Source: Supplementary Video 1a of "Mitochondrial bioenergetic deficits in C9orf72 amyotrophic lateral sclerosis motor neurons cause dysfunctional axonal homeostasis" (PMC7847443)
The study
The authors grow spinal motor neurons from induced pluripotent stem cells of ALS patients carrying the C9orf72 repeat expansion, compare them with gene-corrected (isogenic) control neurons, and examine axons, mitochondria and energy metabolism.

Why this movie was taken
It is an example from the live-imaging assay of mitochondrial transport in axons. It shows one stretch of axon, about 100 µm long, from a C9orf72 mutant motor neuron (label at top left); a companion movie shows the isogenic control. Neurons were sparsely transduced with lentivirus carrying mitoDsRed2, so the bright objects on black are labelled mitochondria; the axon itself is not stained. Widefield fluorescence, 63x, about 21 days after plating, 37 °C; small z-stacks shown as maximum projections. One frame every 5 s, 0 to 300 s (clock printed in the frames). Scale bar 10 µm. Single panel. It is not stated whether the stretch is proximal or distal, or which end faces the cell body.

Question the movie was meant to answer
How do mitochondria behave along this axon over five minutes: which, if any, change position, in which direction and how far?

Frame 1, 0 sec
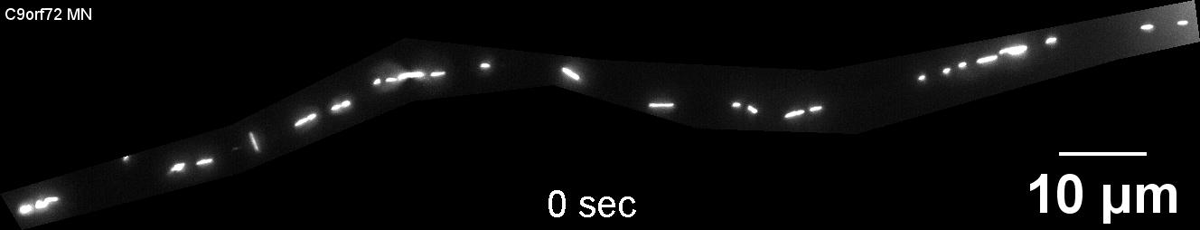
This stretch of motor neuron axon holds a chain of separate mitochondria, about two dozen marked by mitoDsRed2, whose positions decide where ATP is made and calcium buffered far from the cell body. In axons generally, kinesin-1, coupled through Miro and TRAK adaptors, carries mitochondria along microtubules toward the terminal, while dynein-dynactin carries them back. Syntaphilin and other anchors, or local calcium and energy state, hold many of them in place, so even healthy axons keep a large parked pool. The assay asks how much of this traffic survives in a C9orf72 mutant axon, where too little motor engagement, ATP or intact track could each reduce movement.

At 0 s the mitochondria are short rods and dots, roughly 1 to 3 µm long and mostly aligned with the axon, as expected in a narrow process. They are unevenly spread: some sit nearly end to end, and the larger bright body in the close-up may be several overlapping organelles, while other stretches of about 10 µm hold none. One thin mitochondrion lies across the axon's course and may belong to a crossing neurite. A single frame cannot separate parked from moving mitochondria, and because the cell body's side is unknown, any movement cannot be called anterograde or retrograde.

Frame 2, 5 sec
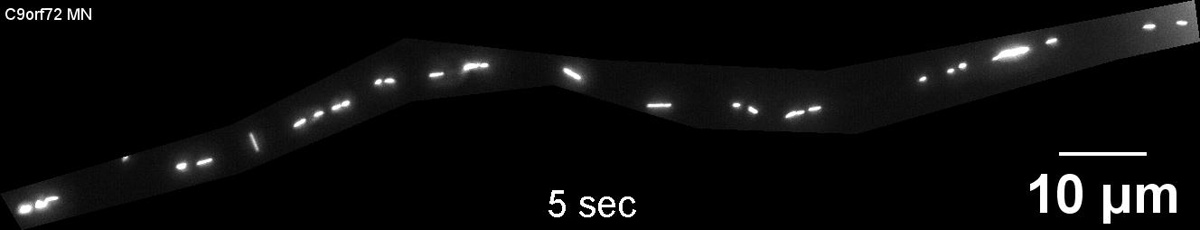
Motor-driven transport is still running in this mutant axon, but only a few mitochondria use it over these 5 s. The large bright body has left its place, and a shorter one now sits against the next parked dot, beyond a rod that stayed put. If this is the same cargo, it ran about 6 to 7 µm, or 1.3 µm/s, away from the crossing mitochondrion. That speed fits kinesin or dynein on microtubules, not diffusion, and it implies enough ATP and intact track here. Its shortening supports the idea of overlapping organelles, though motion blur could also have lengthened it at 0 s.

Farther along the same way, another rod has probably slid 1 to 3 µm into its larger neighbour; overlap and fusion look alike here. Back toward the crossing mitochondrion, one rod's site now holds two bodies, perhaps a separated overlapping pair, a division or an arrival. Most of the others, including the crossing one, have held position, consistent with anchoring, but 5 s is too short to exclude a pause.

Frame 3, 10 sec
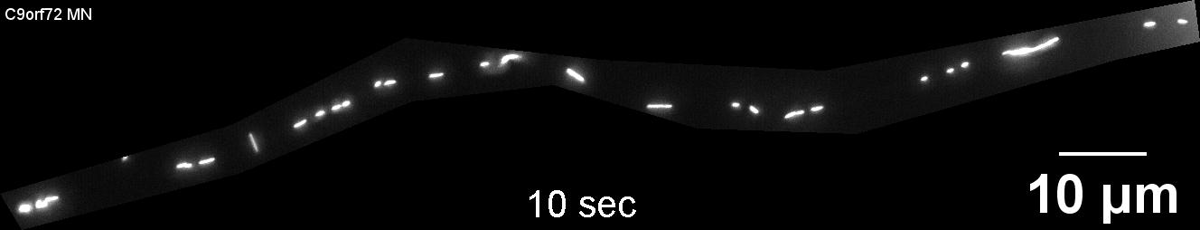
The mobile mitochondrion keeps running the same way, away from the crossing mitochondrion, and has overtaken its parked neighbour. It covered about 4 µm in 5 s, near 0.8 µm/s, somewhat slower than before but still motor-driven. The dot it had touched stayed in place and they separated cleanly, so that contact was overlap or a brief touch rather than lasting fusion, and the anchored organelle did not block the track. The cargo is now bent, probably following a curved track or pulled unevenly by its motors.

Farther along, the large mitochondrial body has become a thinner profile about 6 µm long, and its leading end now covers the site of the dot ahead. A rod that slid in earlier may be emerging on the far side, or the mitochondrion may be stretched by a pull at its front; overlap and fusion remain indistinguishable.

The others shifted by fractions of a micrometre at most, so directed movement remains limited to a minority.

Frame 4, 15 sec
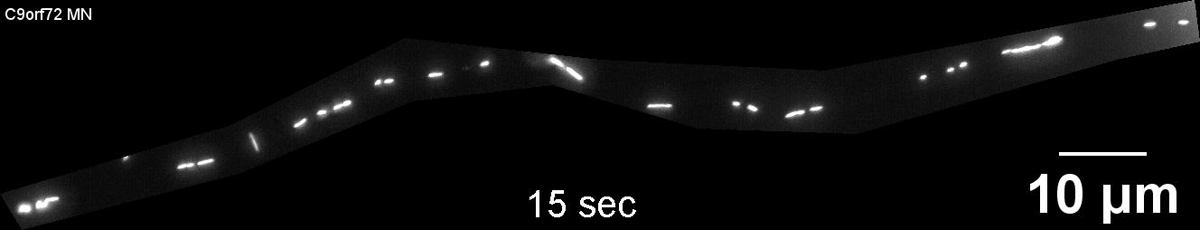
The mobile mitochondrion is still under motor-driven transport in the same direction. It advanced about 5 µm in 5 s, roughly 1 µm/s, to reach the next parked rod. Its slower previous step was therefore not the start of a stop, and its motors stayed engaged through the turn in the axon. The bend has gone, and it now lies straight and in line with the parked rod, which favours a curved track over uneven pulling as the cause of that shape.

The two mitochondria sit end to end with a narrow dim gap, so they are close or touching, with no evidence of fusion. The parked rod has not been pushed along, as expected if it is anchored. Whether the cargo pauses here or passes, as it did the last neighbour, is not yet clear.

Farther along, the elongated mitochondrial body has a brighter, thicker leading end but has barely advanced, perhaps because organelles overlap there. The rest remain parked.

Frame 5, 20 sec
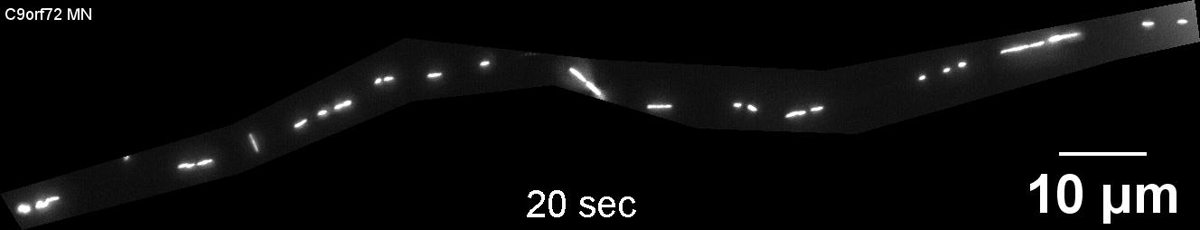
The mobile mitochondrion has probably passed the parked rod and kept going at its usual pace. One rod still lies within about 0.4 µm of the parked site, and another now lies just ahead of it. If the cargo is the front one, it moved nearly 5 µm in 5 s, about 1 µm/s, matching its earlier steps and its earlier clean overtaking. The alternative is that both moved together by about 2.5 µm, with the cargo pushing or towing the other; their similar size and brightness leave this open. The gap between them persists, so nothing indicates fusion.

Farther along, the elongated mitochondrial body now resolves into about three segments spanning 9 µm. Its leading segment has advanced about 2 µm (0.4 µm/s) while the rear end held. This favours a mobile mitochondrion emerging from overlap with parked ones over a single organelle being stretched. The remaining mitochondria stay essentially in place, including the crossing one.

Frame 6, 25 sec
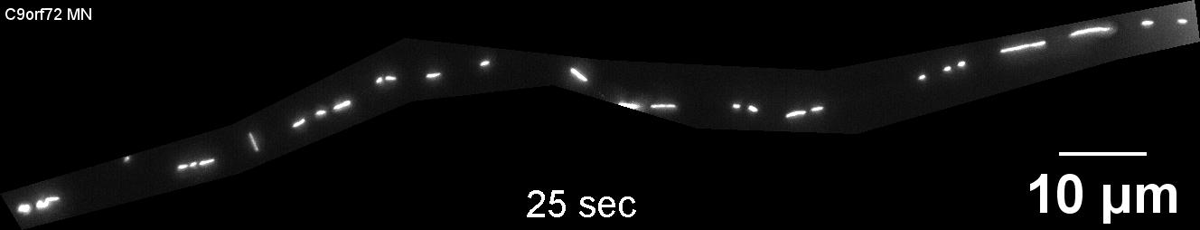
Two mitochondria are now clearly under motor-driven transport in the same direction, while most of their neighbours stay parked. The first runner has cleared the rod it met at 15 s: that rod remains in place, and the runner lies about 4 µm beyond its last position, near 0.8 µm/s. This supports overtaking and argues against pushing or towing of its neighbour. It now approaches another parked rod, though the cropped edge may cut off part of it.

Farther along, the elongated cluster has come apart. Its leading mitochondrion pulled away about 2.5 to 3 µm (0.5 to 0.6 µm/s), leaving a gap of nearly 3 µm, while the rest barely moved. This confirms a mobile organelle leaving stationary ones. The dot that lay ahead of the cluster, overlapped at 10 to 20 s, has gone from its site. The runner has therefore probably taken it along, which also fits its slightly greater length and the loss of its thick rear; towing, shared motors and fusion are all possible.

Toward the crossing mitochondrion, one of a parked pair now appears as two short bodies; fission and separation of overlapping organelles both remain possible.

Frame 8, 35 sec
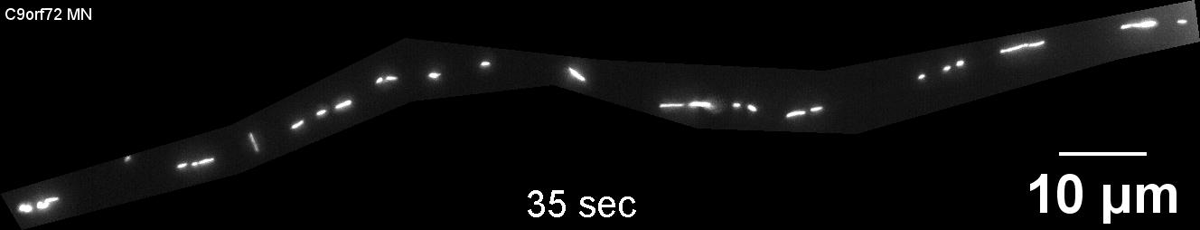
Both mobile mitochondria keep running the same way, and the first overtakes another parked rod. Its leading edge advanced nearly 5 µm by 30 s, overlapping the rod in one bright body, then about 3 µm as they separated by 35 s. That is roughly 0.9 then 0.6 µm/s, so its motors worked throughout, with some slowing. The separation again argues against lasting fusion.

The passed rod was not perfectly fixed: it shifted nearly 1 µm in the runner's direction by 30 s, then stayed there. The runner probably dragged it briefly in the narrow axon, suggesting a tether with some give, though a short motor-driven step of its own is possible.

The second runner moved about 3 to 4 µm, then about 2 µm, and now overlaps the next parked dot; it also shortened from about 5 to 4 µm, perhaps because less motion blur stretches it. The other mitochondria, including the crossing one, only jitter, so long-range transport remains confined to two.

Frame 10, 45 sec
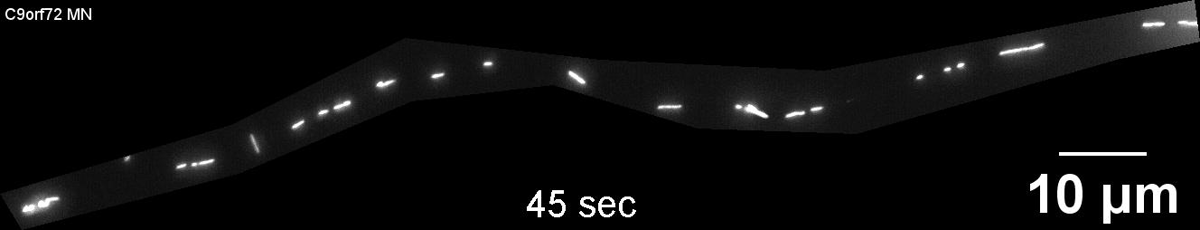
Both mobile mitochondria remain under motor-driven transport in the same direction, but the first has slowed. Its leading edge advanced about 4 to 5 µm by 40 s, near 0.9 µm/s, past one parked dot and onto the next, then only about 1.5 µm by 45 s. At 40 s it was compact and rounded, about 1.6 µm long, and then extended obliquely along the axon's bend with a thick rear. It probably bunched up or tilted at the turn before its front was drawn out, and the thick rear fits overlap with the second dot, although fusion is possible.

The second runner has probably reached the end of the stretch, but it did not leave the site it crossed unchanged. Where one parked dot of about 1.5 µm lay until 25 s, two bodies now lie end to end over about 2.6 µm, with roughly half as much mitoDsRed2 signal again. Transport has therefore delivered a mitochondrion here, probably the dot the runner picked up on its way out; division of the runner is the alternative.

Toward the crossing mitochondrion, the short body that separated at 25 s is still apart from its former partner and lies closer to the next rod, so the two have not rejoined. Most others stay parked.

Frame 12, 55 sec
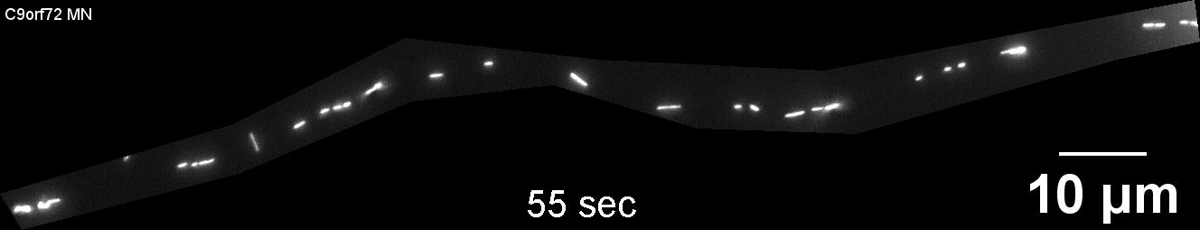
The first runner keeps its motors engaged, while another mitochondrion begins moving the other way. The runner's leading edge advanced about 8 µm in 10 s (0.8 µm/s), so the slow step at 45 s was a brief slowing. At 50 s it overlapped a parked rod, trailing a faint blur, and by 55 s it had passed that rod and the next. Both parked rods and the dot behind its former thick rear stayed in place, which settles that thickening as overlap rather than lasting fusion.

Near the axon's bend, one of two neighbouring mitochondria that had been distinct since 5 s closed in on its partner, then slid over it and emerged on the other side by 55 s, toward the crossing mitochondrion. A shift of 2 to 3 µm past a neighbour that stayed put points to engagement of the oppositely directed motor, though one step could still be release of a tether. Farther along, the long mitochondrion shortened from about 5 to 3 µm as its far end drew back and thickened, probably because one organelle slid back over a parked one; contraction is also possible. At the other end of the stretch, one body edged nearly 1 µm outward, too little to call transport.

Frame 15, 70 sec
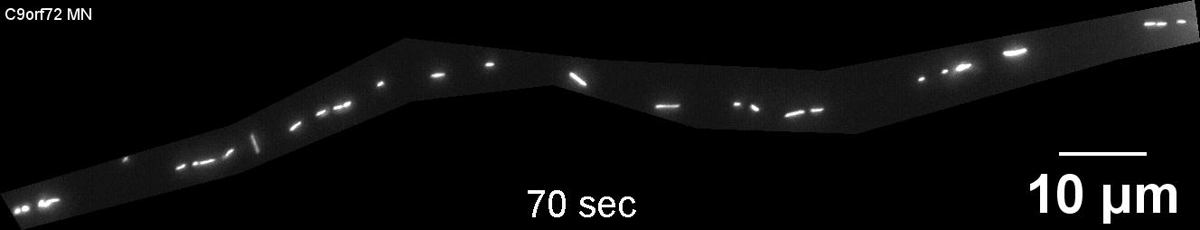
Transport now clearly runs both ways in this mutant axon, so both kinesin-type and dynein-type motors are probably working, though which is which stays unknown. The mitochondrion that slid over its neighbour at the bend ran on toward the crossing mitochondrion, through a parked cluster, past the crossing mitochondrion and up to the parked rods beyond. It covered about 17 µm in 15 s (roughly 1.2 µm/s), far too much for tether relaxation. Its former neighbour stayed at the bend; because the two had been distinct before, the departure needs no fission. The crossing mitochondrion did not shift as the cargo passed, consistent with it lying in another neurite or being anchored.

The first runner kept going the opposite way, about 15 µm at near 1 µm/s, fastest across the empty stretch. It passed two parked dots and now overlaps the third. At that end, the outermost body is no longer visible, perhaps carried past the cropped edge. Most other mitochondria remain parked.

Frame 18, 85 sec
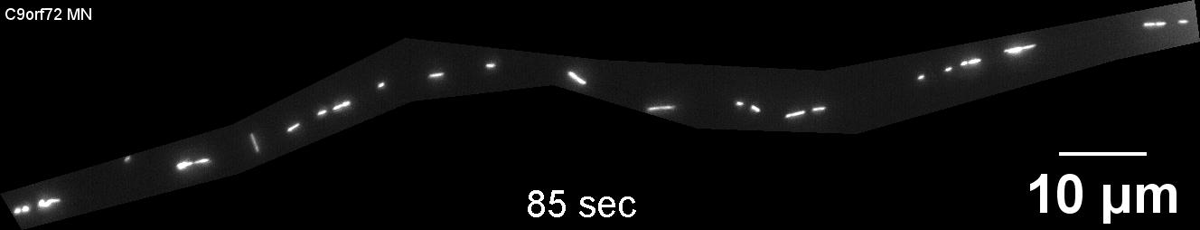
Both long-distance travellers have slowed or stalled beside parked mitochondria, so transport falls sharply without any sign that the track is broken. The mitochondrion running past the crossing one entered the cluster beyond, covering about 3.5 µm by 75 s (0.7 µm/s), then about 1.5 µm, then 0.5 µm or less. By 85 s it probably lies over the far rod, forming a thick bright body, while the thin rod it passed stays uncovered in its old place. Motor release, anchoring or local crowding could each cause such deceleration; a pause, docking and fusion are not yet separable.

The first runner stopped almost as abruptly. The bright overlap at 70 s has resolved into the third parked dot and a second body just beyond it, which was not there before and is probably the runner. It moved about 1 µm by 75 s and only fractions of a micrometre afterwards. Farther along, the large rod lengthened outward by about 1 µm at 80 to 85 s, probably as overlapping organelles slid apart.

Near mid-stretch, a parked rod extended nearly 1 µm toward the crossing mitochondrion at 85 s, possibly the start of movement. The others hold position.

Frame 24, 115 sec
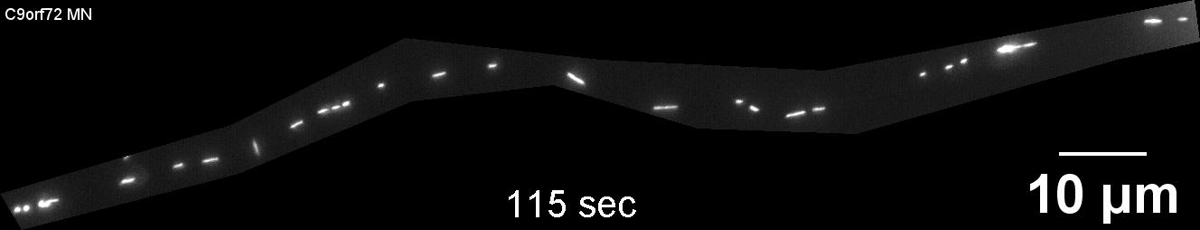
Both travellers resume long-distance transport after pauses beside parked mitochondria, so their motors had been disengaged or restrained rather than lost. Beyond the crossing mitochondrion, the reversed cargo first stretched back across the gap at 90 s, then crept forward by less than 1 µm per frame, lying alongside another organelle as two strands. By 115 s it broke free, running about 4.5 µm in 5 s (0.9 µm/s). Two parked rods remain where three bodies lay before it arrived, so a small resident mitochondrion has probably left with it. The separation argues against lasting fusion with the rods left behind. The stretching suggests opposing motors or a tether, unless two organelles merely aligned.

At the other end, the first runner crept by less than 1 µm beside the third dot until 110 s. It had gone from there by 115 s, as the near side of the large rod brightened, which suggests a 3 to 4 µm run onto that rod.

The mid-stretch rod only shuttles by about 1 µm, so its extension at 85 s did not begin a run.

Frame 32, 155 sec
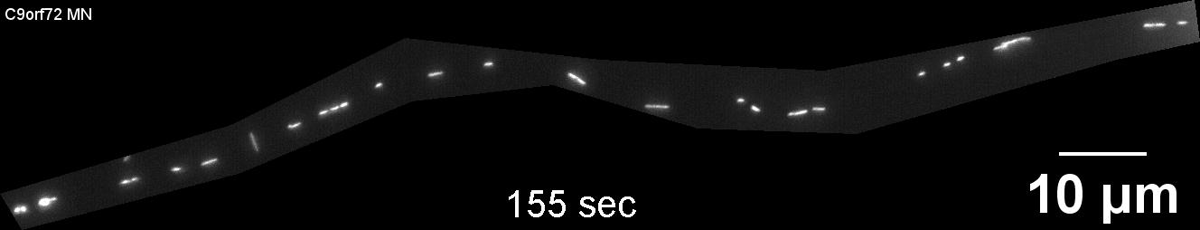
Motor-driven transport carries one mitochondrion, probably the first runner, out of its stop beside parked organelles and over nearly 20 µm to the outer end of the stretch. Its bright body shifted to the front of the cluster by 120 s and had barely advanced by 125 s. It then ran about 7 µm by 130 s (1.4 µm/s) and another 6 µm or so by 135 s (about 1.2 µm/s), overlapping the next parked pair. By 140 s it had reached the outermost dot; a trace remained at the cropped edge at 150 s and was gone by 155 s, so it probably left the stretch. The passed pair and dot stayed put.

The cluster it left is thinner and resolves into aligned rods, which supports overlap rather than lasting fusion. Its rear rod slipped back 1 to 2 µm, then largely returned, suggesting an elastic tether or opposing motors.

The oppositely directed cargo has stalled again where it arrived at 115 s, on track that was empty before. It now lies there as a rod of about 2 µm that at times resolves into two bodies, so a companion probably came with it. The crossing mitochondrion drew in to about 1.5 µm by 120 s and regained about 2.4 µm by 135 s, a passing change of shape or tilt rather than transport. The rest remain parked, so the long run reflects one cargo's re-engagement, not a general revival of traffic.

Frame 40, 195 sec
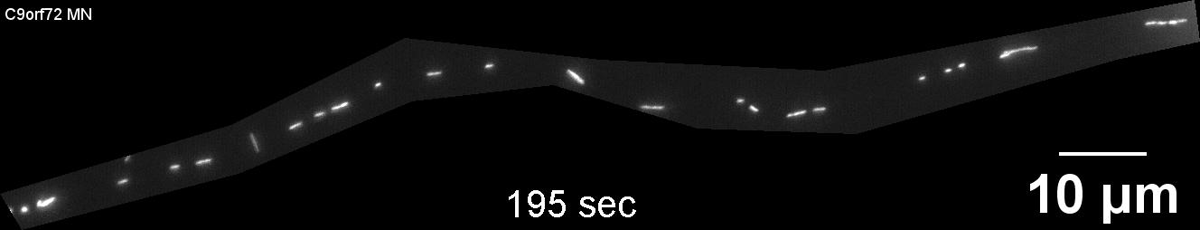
Motor-driven transport restarts beyond the crossing mitochondrion, where part of the stalled reverse cargo moves on. The rod that had waited there since 115 s tilted outward by 175 s. By 180 s a faint, blurred body lay about 5 µm farther out (near 1 µm/s), and the rod left behind had lost more than a third of its mitoDsRed2 signal. Two organelles had therefore probably been paused together, though division is possible. By 185 s the bright outer cluster had a tail on its near side, which retracted into it by 195 s, so the cargo probably stopped there; docking and fusion cannot be separated.

At the opposite end, another mitochondrion has entered the stretch in the same reverse direction. A small body showed at the cropped edge at 185 s, and by 195 s an extra bright one lay inside the outermost dot, touching the parked pair, which was still complete.

Nearby, the large rod and its rear neighbour slid back about 1 to 2 µm at 160 s, briefly separating, then returned and settled slightly farther out. This second recoil strengthens the case for a tether or opposing motors. Nearer the bend, members of a parked cluster separated by under 1 µm, and the mid-stretch rod still shuttles without starting a run. Most others remain parked.

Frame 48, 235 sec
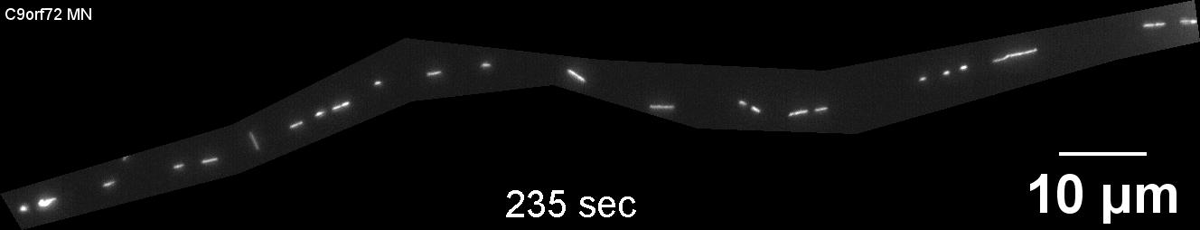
Long-distance transport pauses again, and no mitochondrion makes a sustained run in these 40 s. What remains is slow, halting movement of probably loosely held organelles. Beyond the crossing mitochondrion, the rod left behind at 180 s crept about 1.5 µm outward with a partial reversal at 215 s. At roughly 0.04 µm/s on average, this is far below the earlier runs and fits intermittent motor engagement against a tether or an opposing motor, although slack in the axon could contribute. The bright outer cluster changed shape but visibly released no cargo, so the traveller that entered it probably remains stopped there. A small body at the cropped edge beyond it had gone by 210 s, probably out of view.

At the opposite end, the newcomer seen at 195 s shuttles by 1 to 2 µm around the outermost dot: it lay over the dot at 200 s, beyond it at 210 s, just inside it at 225 s and outside again by 230 to 235 s. Such reversals fit opposing motors taking turns on one organelle, or a motor pulling against a tether. The parked pair beside it stayed whole. The large rod edged outward, then slid back 1 to 1.5 µm at 235 s, a third recoil consistent with elastic restraint. The mid-stretch rod still shuttles by about 1 µm; most others stay parked.

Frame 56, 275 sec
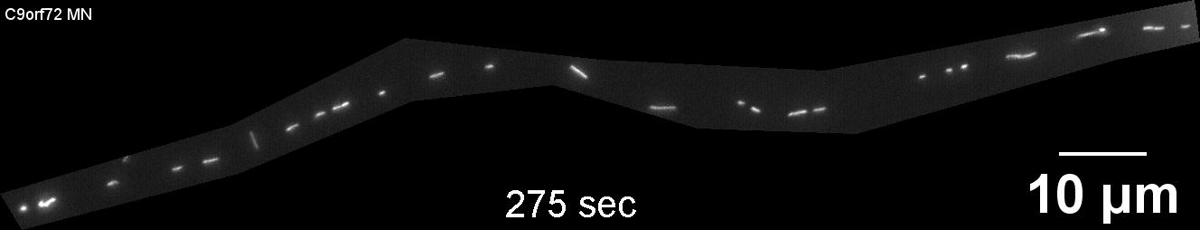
Motor-driven transport resumes when one mitochondrion breaks away from the restrained large rod near the outer end. The whole rod first regained about 1.5 µm outward by 250 s, then moved by less than 1 µm, while a notch sharpened between its front 2 µm and its rear. Between 270 and 275 s the front part ran nearly 6 µm (about 1.1 µm/s) and left about 3.5 µm parked behind. The large rod was therefore probably two mitochondria lying end to end, or one that divided under pull. The released rear turned from straight to bent, consistent with lost tension.

The newcomer at the outer tip moved the other way. It passed from the outermost dot onto the parked pair between 240 and 250 s, and the pair held three bodies until 270 s. At 275 s only two remain, and a bright spot has appeared about 6 µm farther in, at the tip of the outbound runner. The newcomer has probably run in at about 1 µm/s and met the runner there, so the bright tip says nothing about which end the runner's motors pull.

The mid-stretch rod crept about 1.4 µm outward by 260 s, snapped back about 2 µm by 270 s and partly recovered, so its shuttling looks like motor pull against an elastic restraint. Beyond the crossing mitochondrion, the bright cluster still released nothing visible, and most others stay parked.

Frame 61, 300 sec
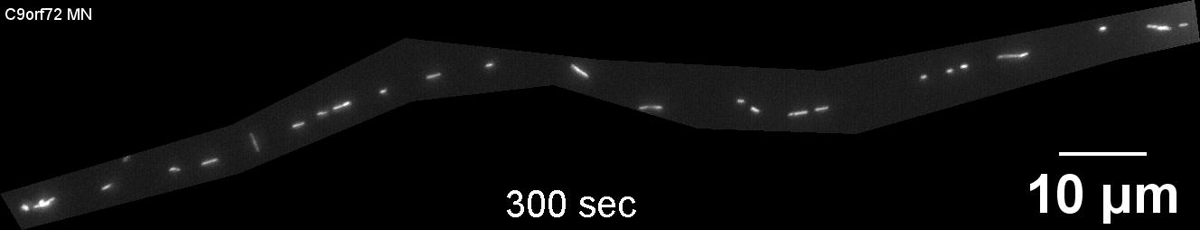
The runner's motors carry it on to the outer chain, where it stalls. Its rear advanced 5 to 6 µm by 280 s (about 1.1 µm/s) and under 2 µm by 285 s. The brightest overlap then shifted 1 to 2 µm forward and stopped, so pausing, docking and fusion remain possible. The bright spot at its tip at 275 s stayed behind as a separate dot and has held its place since. This fits two mitochondria that met and passed on the same stretch, the incoming one stopping there; a piece dropped by the runner is less likely but possible.

By 300 s the large rod's remainder had slid back about 1 µm and the mid-stretch rod nearly 2 µm. Mitochondria between them held position, so the whole axon did not shift; local restraints or opposing motors fit better. Beyond the crossing mitochondrion, the bright cluster reached its outer dot, but no run began.

Over five minutes, about half a dozen mitochondria made directed runs near 1 µm/s, in both directions and two of them over tens of micrometres, while most stayed parked. This axon's motors and track still work, but whether traffic is reduced requires the isogenic control.

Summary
Kinesin and dynein motors haul mitochondria along axonal microtubules in opposite directions, while anchors hold others in place. In this C9orf72 axon most labelled mitochondria stayed parked and a few ran at about 0.6–1.4 µm/s. The first runner left the bend at 0–5 s and overtook many parked mitochondria. It stopped beside a parked dot from 70 to 110 s, and probably the same organelle then ran on and left the outer end by 155 s. A second went the same way by 45 s, probably picking up a parked dot and leaving a mitochondrion beside another. A third broke from the large rod at 270–285 s. Traffic also ran the other way. One of a pair at the bend left at 50–70 s, passed the crossing mitochondrion, paused, and ran again by 115 s, probably with a companion; one of these two moved on at 180 s. Another came in past the outer end by 195 s, shuttled there, and probably ran inward at 270–275 s, passing the third runner.

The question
Partly answered. Most mitochondria kept their places, give or take 1–2 µm, as 0 and 300 s show. Three moved toward the outer end: one about 65 µm by 70 s and probably 95 µm in all, one at least 15 µm and perhaps 25 µm by 45 s, and one about 14 µm (270–300 s). Two or three travelled the opposite way: one about 32 µm by 115 s, it or its companion about 8 µm more (175–195 s), and the incomer probably about 10 µm (195–275 s). Overlaps make identities after pauses uncertain. Anterograde and retrograde cannot be assigned. In the companion isogenic control movie, moving mitochondria appear in the gaps between parked ones several times more often and in both directions, but one axon of each kind cannot establish a transport defect.

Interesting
1. Runners often paused beside parked mitochondria (70–120 s, 115–175 s beside none, 285–300 s), though they passed many others. These could be anchoring sites, crowded track or brief fusion. Confidence is moderate for the pauses and low for the cause. Compare pause sites with randomised positions in many kymographs, and use mitochondrial photoactivatable GFP to detect content exchange.

2. The large rod and mid-stretch rod crept outward and slid back 1–2 µm repeatedly while neighbours held still. This suggests an elastic tether or opposing motors. Confidence is high for the movement and low for the mechanism. Image faster, and compare syntaphilin knockdown with acute dynein inhibition.

3. Passing traffic rearranged the parked pool: one dot vanished from its site at 25 s, a body was added beside another at 45 s, and mitochondria settled on empty track at 115 s and 275 s. Transport may pick up and set down organelles, by co-transport or by splitting a cargo. Confidence is high for the new positions, moderate for pick-up, and low for fission. Photoactivate single cargoes and label Drp1.

